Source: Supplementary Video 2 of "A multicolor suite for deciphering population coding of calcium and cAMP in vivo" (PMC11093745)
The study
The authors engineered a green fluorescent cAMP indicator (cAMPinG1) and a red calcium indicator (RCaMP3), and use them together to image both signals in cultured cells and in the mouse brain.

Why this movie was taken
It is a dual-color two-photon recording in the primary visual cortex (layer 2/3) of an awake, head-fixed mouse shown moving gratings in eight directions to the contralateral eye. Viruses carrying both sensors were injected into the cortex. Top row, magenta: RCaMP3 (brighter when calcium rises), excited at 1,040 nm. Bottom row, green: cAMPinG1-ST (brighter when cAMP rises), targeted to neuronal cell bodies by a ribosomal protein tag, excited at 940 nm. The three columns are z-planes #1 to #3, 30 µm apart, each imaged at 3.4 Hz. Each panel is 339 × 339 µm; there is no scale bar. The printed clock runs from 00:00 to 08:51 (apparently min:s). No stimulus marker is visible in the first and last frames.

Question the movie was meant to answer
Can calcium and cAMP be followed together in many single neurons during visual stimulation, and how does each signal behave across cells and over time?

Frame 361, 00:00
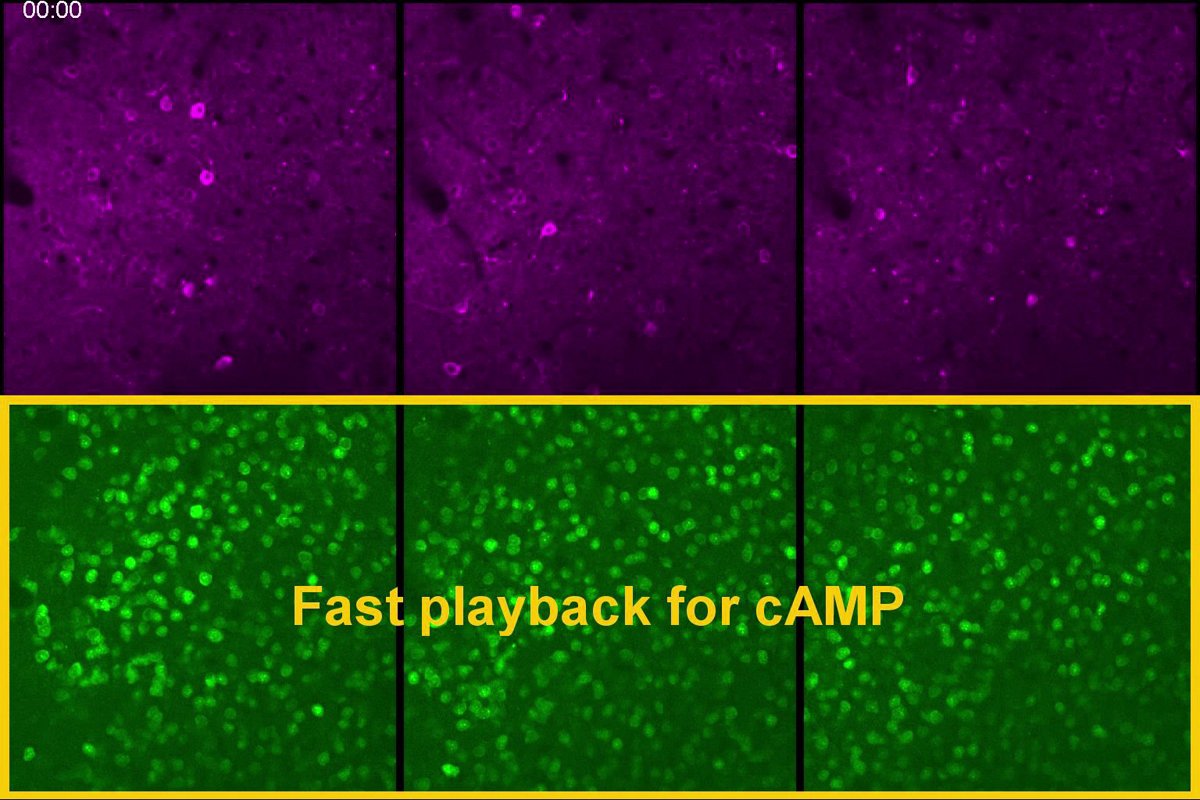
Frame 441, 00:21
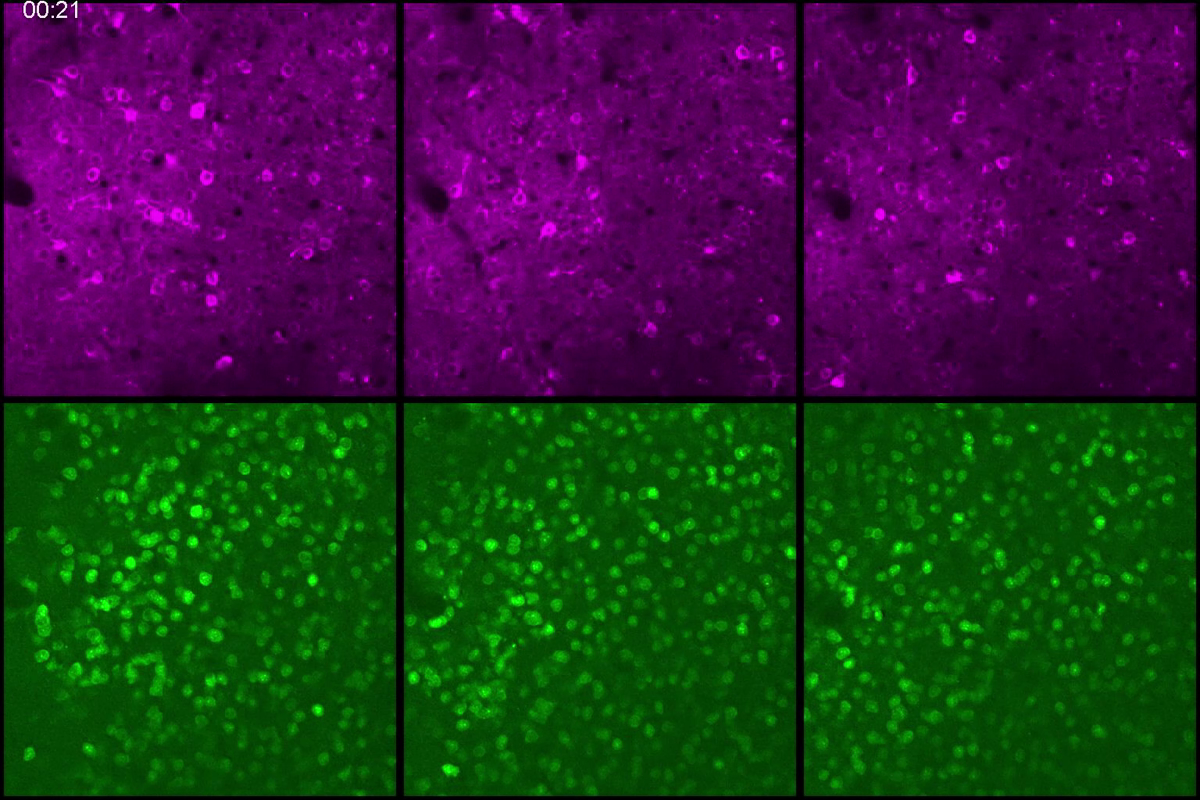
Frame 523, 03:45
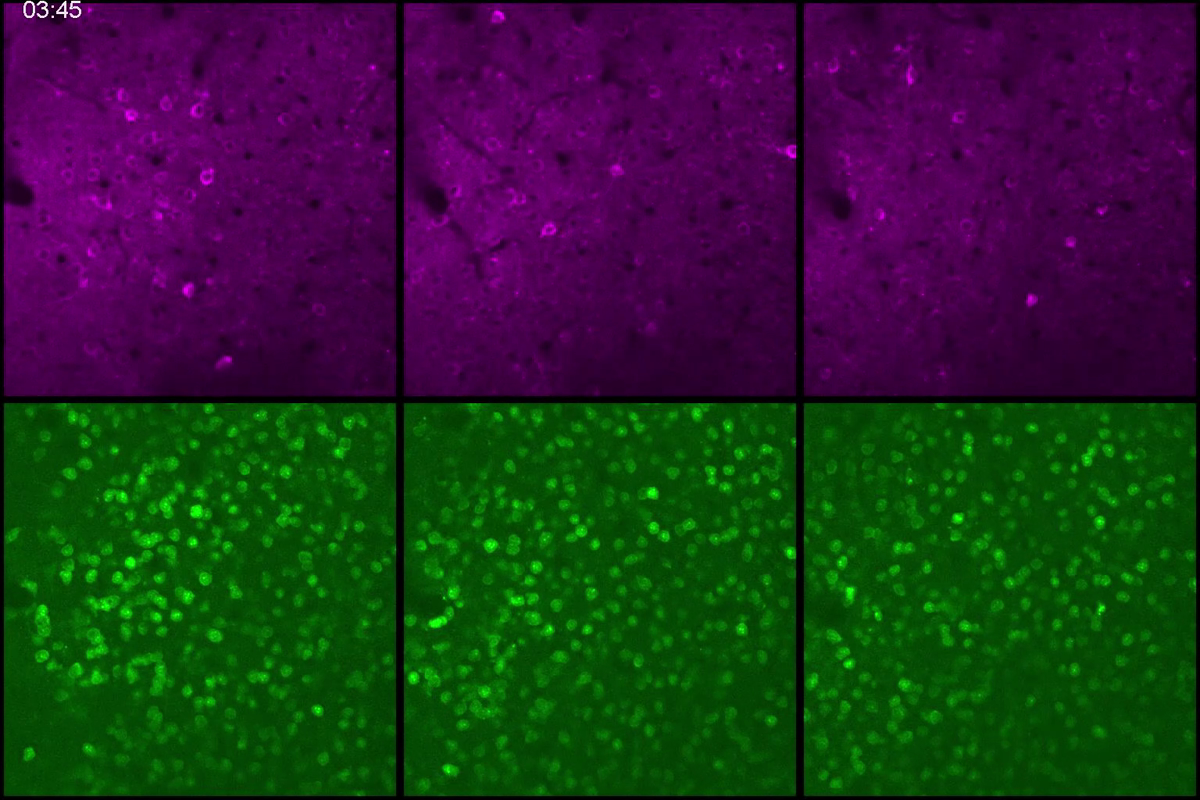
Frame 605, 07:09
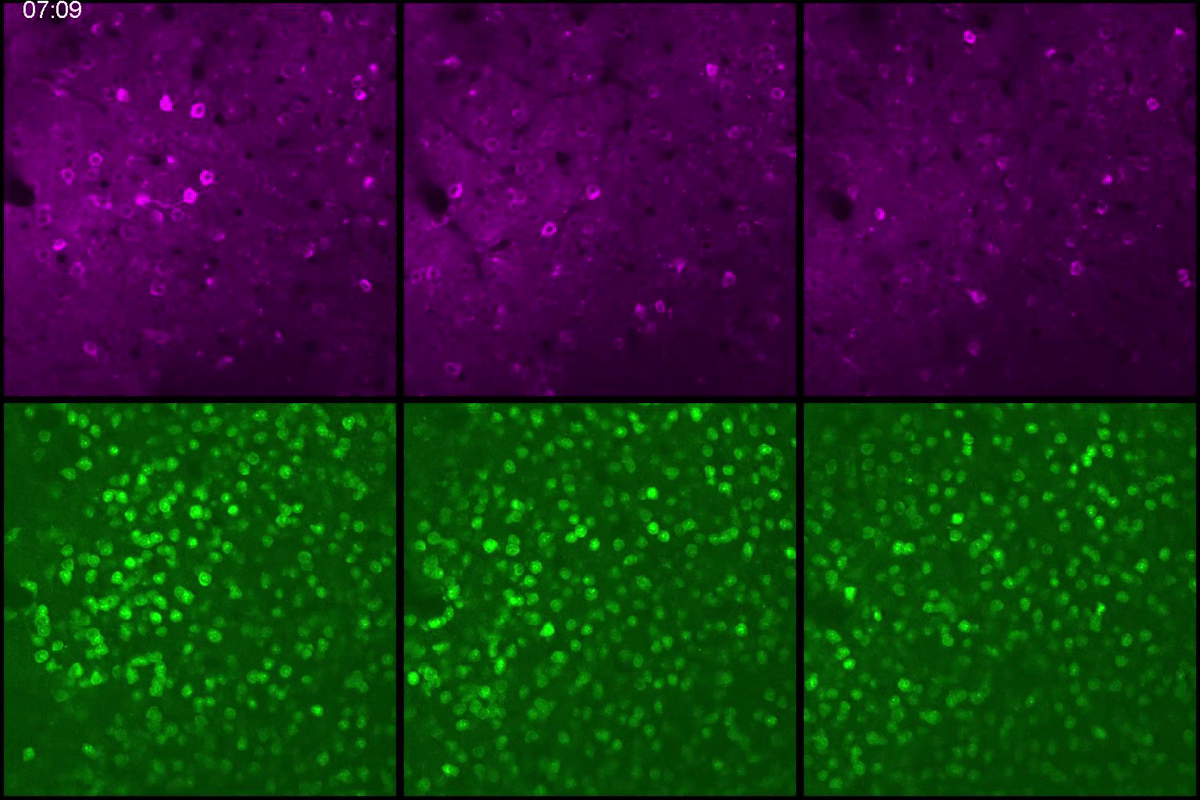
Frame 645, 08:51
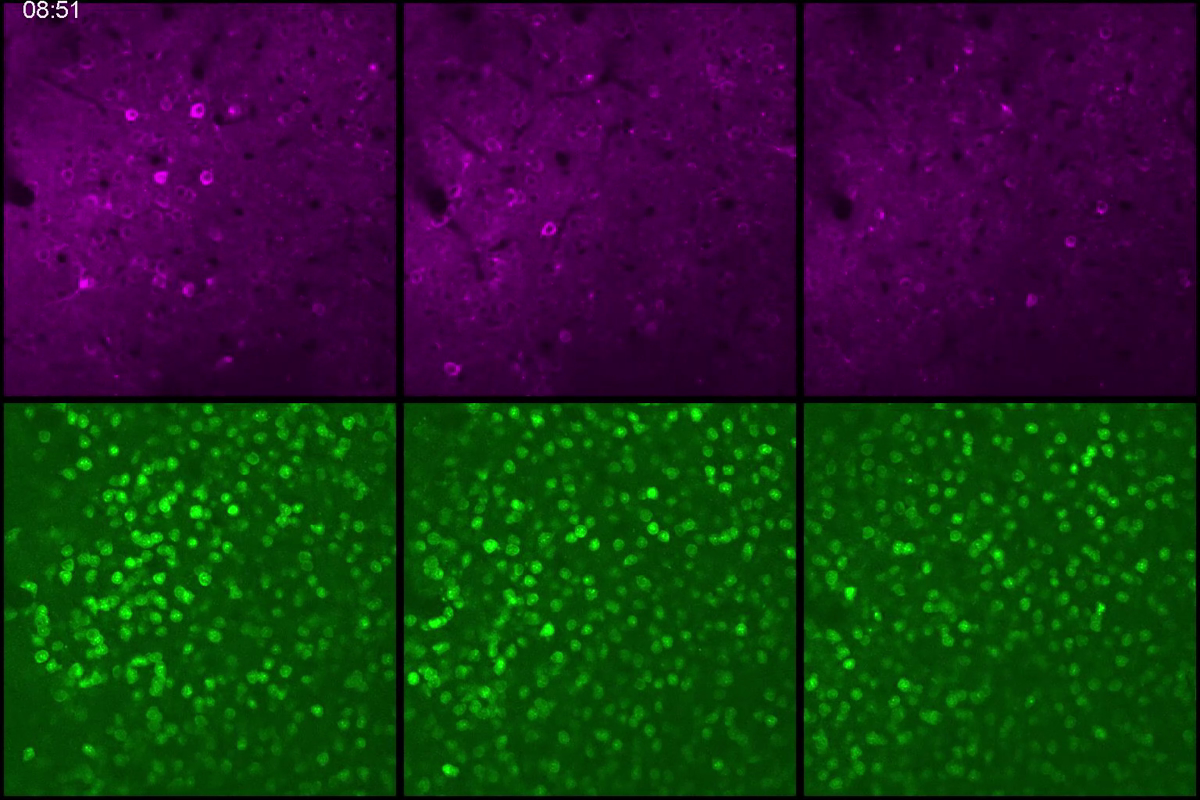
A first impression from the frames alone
Visual stimulation may lower cAMP in neurons that were active before it. Seen: two neurons active before the shared waves later lose cAMP signal. The plane #1 soma leaves the display ceiling after a long spell of reduced calcium and begins to recover after renewed firing by 00:59. The plane #2 soma falls below its opening cAMP, then rises in steps by about half as calcium returns between 03:45 and 07:09. Inference: resting cAMP in these cells may be partly maintained by ongoing spiking, so gratings that silence them would reduce cAMP. Vision would then redistribute cAMP in both directions. Two cells only, and the global dip and a likely focus shift overlap the plane #2 decline.

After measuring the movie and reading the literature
Neurons' cAMP fades when their calcium activity drops
Two neurons that were active before the gratings do lose cAMP as their calcium drops and regain it when calcium returns, but cAMP also fades when neurons fall quiet with no grating on screen, and neurons silent throughout lose much of it too, so the movie does not show that vision lowers cAMP by silencing neurons.

The first reader noticed neurons already bright with calcium before the gratings that later lost cAMP, and proposed that vision lowers cAMP by silencing cells whose firing had been maintaining it. The deciding test, silencing ongoing firing, cannot be run on this movie.

The observation holds in both named cells. The plane 1 and plane 2 somata begin with high calcium, fall quiet and lose green signal; both start to regain it seconds after calcium returns at about 0:52 of the slow clip. Their loss at 150-330 s is not unusual beside silent cells. Clipping understates the plane 1 loss, and a probable focus shift makes the late plane 2 overshoot untrustworthy.

Among 260 active cells, cAMP follows the cell's own calcium with a lag of about 15 s. It exceeds the cell's own time-shift null in 124, or 140 once slow trends are removed; 57 and 38 of 259 silent cells also pass, so this test is lenient and the coupling is common rather than universal. After firing followed by quiet, cAMP falls in 71 of 79 cells during gratings and in 7 of 7 with no grating, at similar speed. A grating is not needed, though seven cells are few.

Two links of the proposed chain are weak. First, much of the loss is shared: silent neurons fell 7.6% early and 14.0% later, and the 19 baseline-active cells 12.5% and 14.4%. After removing the shared change, 13 of 19 are lower early and 10 of 19 later, neither significant. Second, silencing by gratings is not established: only 5 of 19 dropped clearly at the first grating, and their within-cycle dip depends on neuropil subtraction. Choosing cells for being active at the start also guarantees a later fall.

One result favours the reader. Nine cells had more calcium in both blanks than during gratings, against about two expected; 8 of 9 early and 7 of 9 later lie below the silent cells. They are a subset of the 19 and do not differ from 22 cells active only in the opening blank. That spiking maintains their resting cAMP is untested.

The paper already reports calcium-correlated cAMP lasting tens of seconds, spikes raising it, a global decrease in responsive and unresponsive cells, and single traces falling below their start. It defines no suppressed class. In retinal ganglion cells resting PKA was set independently of calcium. I judge the fading real and ordinary, and the visual-silencing account about one in five.

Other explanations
1. Gratings silence a class of cells and so lower their cAMP (first reader), about 20%. The deciding test, silencing ongoing firing, cannot be run here.
Against: the 19 baseline-active cells that fall lose 12.5% early against 7.6% in 259 silent cells (p 0.03) but 14.4% against 14.0% at 150-330 s (p 0.29). After the shared change is removed, only 13 of 19 are below zero early (p 0.10) and 10 of 19 later (p 0.47); the early difference is p 0.08-0.11 without clipped cells. Only 5 of 19 had calcium down >20% at the first grating. Within-cycle dip absent at neuropil weight 0 (6 of 19 down) or 0.5 (10 of 19), present at 0.7 (13 of 19, p 0.05) and 1.0 (16 of 19, p 0.0004). Falls after pauses are as steep without gratings, and cells active in the final blank also fell (11 of 18, against 10 of 15 at stimulus onset).
For: 9 of 620 cells have more calcium in both blanks than during gratings (shifted-window null median 2, 95th percentile 4.25). Below the silent median in 8 of 9 early and 7 of 9 at 150-330 s (medians -0.07, -0.14; p 0.0009, 0.005); 8 of 9 recover afterwards. But these 9 are a subset of the 19, do not differ from 22 base-only cells (p 0.17, 0.15), and the recovery coincides with drift.
2. Regression to the mean: selecting cells active at the opening guarantees a later calcium fall.
3. Shared fall (neuromodulation, phosphodiesterase, or haemodynamic occlusion): accounts for most of the 19-cell average loss at 150-330 s, not individual reversals. The paper's mutant sensor lacks the post-stimulus fall.
4. Z-drift: real; cannot produce cAMP that trails calcium, and coupling survives removing slow trends.
5. Red-to-green bleed-through: unlikely, since green lags by about 15 s and the paper excludes it.

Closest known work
Nearest: PMC11093745 (source, opened): same sensors; calcium-correlated, bidirectional, slow cAMP and a global decrease. Left as new: only the split by activity before the stimulus, including 9 of 620 cells more active in both blanks, which is weak.
PMC9468011 (G-Flamp1, opened at passages): two-colour cAMP and calcium in M1 during forced running; about 6% of neurons (3 cells) show cAMP decrease with calcium INCREASE, the opposite sign.
PMC2774513 (retinal ganglion cells, opened at passages): calcium transients precede PKA transients; the baseline rise on blocking PDEs persists without external calcium, so resting PKA is set by PDEs in a calcium-independent way there. Speaks against spike-maintained resting cAMP in that cell type; PKA reporter, explant.
PMC12119086 (opened at passages): gratings lower apparent GFP fluorescence in V1 by haemodynamic occlusion; rival for part of a global green fall.
Searches for firing-dependent basal cAMP and for silencing with a cAMP readout gave no direct match in the titles and openings returned.

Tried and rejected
- Phase averaging of the slow clip with an assumed 8 s period put the class's calcium higher in the assumed grating window; refitting to 8.35 s reversed the sign, so neither is relied on. The version using the silent-cell signal as marker depends on neuropil weight.
- Post-stimulus calcium recovery as proof of suppression: 15 of 19 up with neuropil subtraction (p 0.023), 11 of 19 without (p 0.68).
- Fast-section period fit is aliased by 5 s sampling (7.2 s); discarded.
- Common-removed pseudo-baseline windows vary in sign with the start time: -5.6% at 6 s, +5.8% at 16 s, -9.2% at 351 s; this group test does not show a consistent fall.
- Per-cell shift null is lenient: silent cells pass in 57 (raw) and 38 (trends removed) of 259.
- Drift was detected but could not be corrected.
- Two scripts failed in part and were rerun.

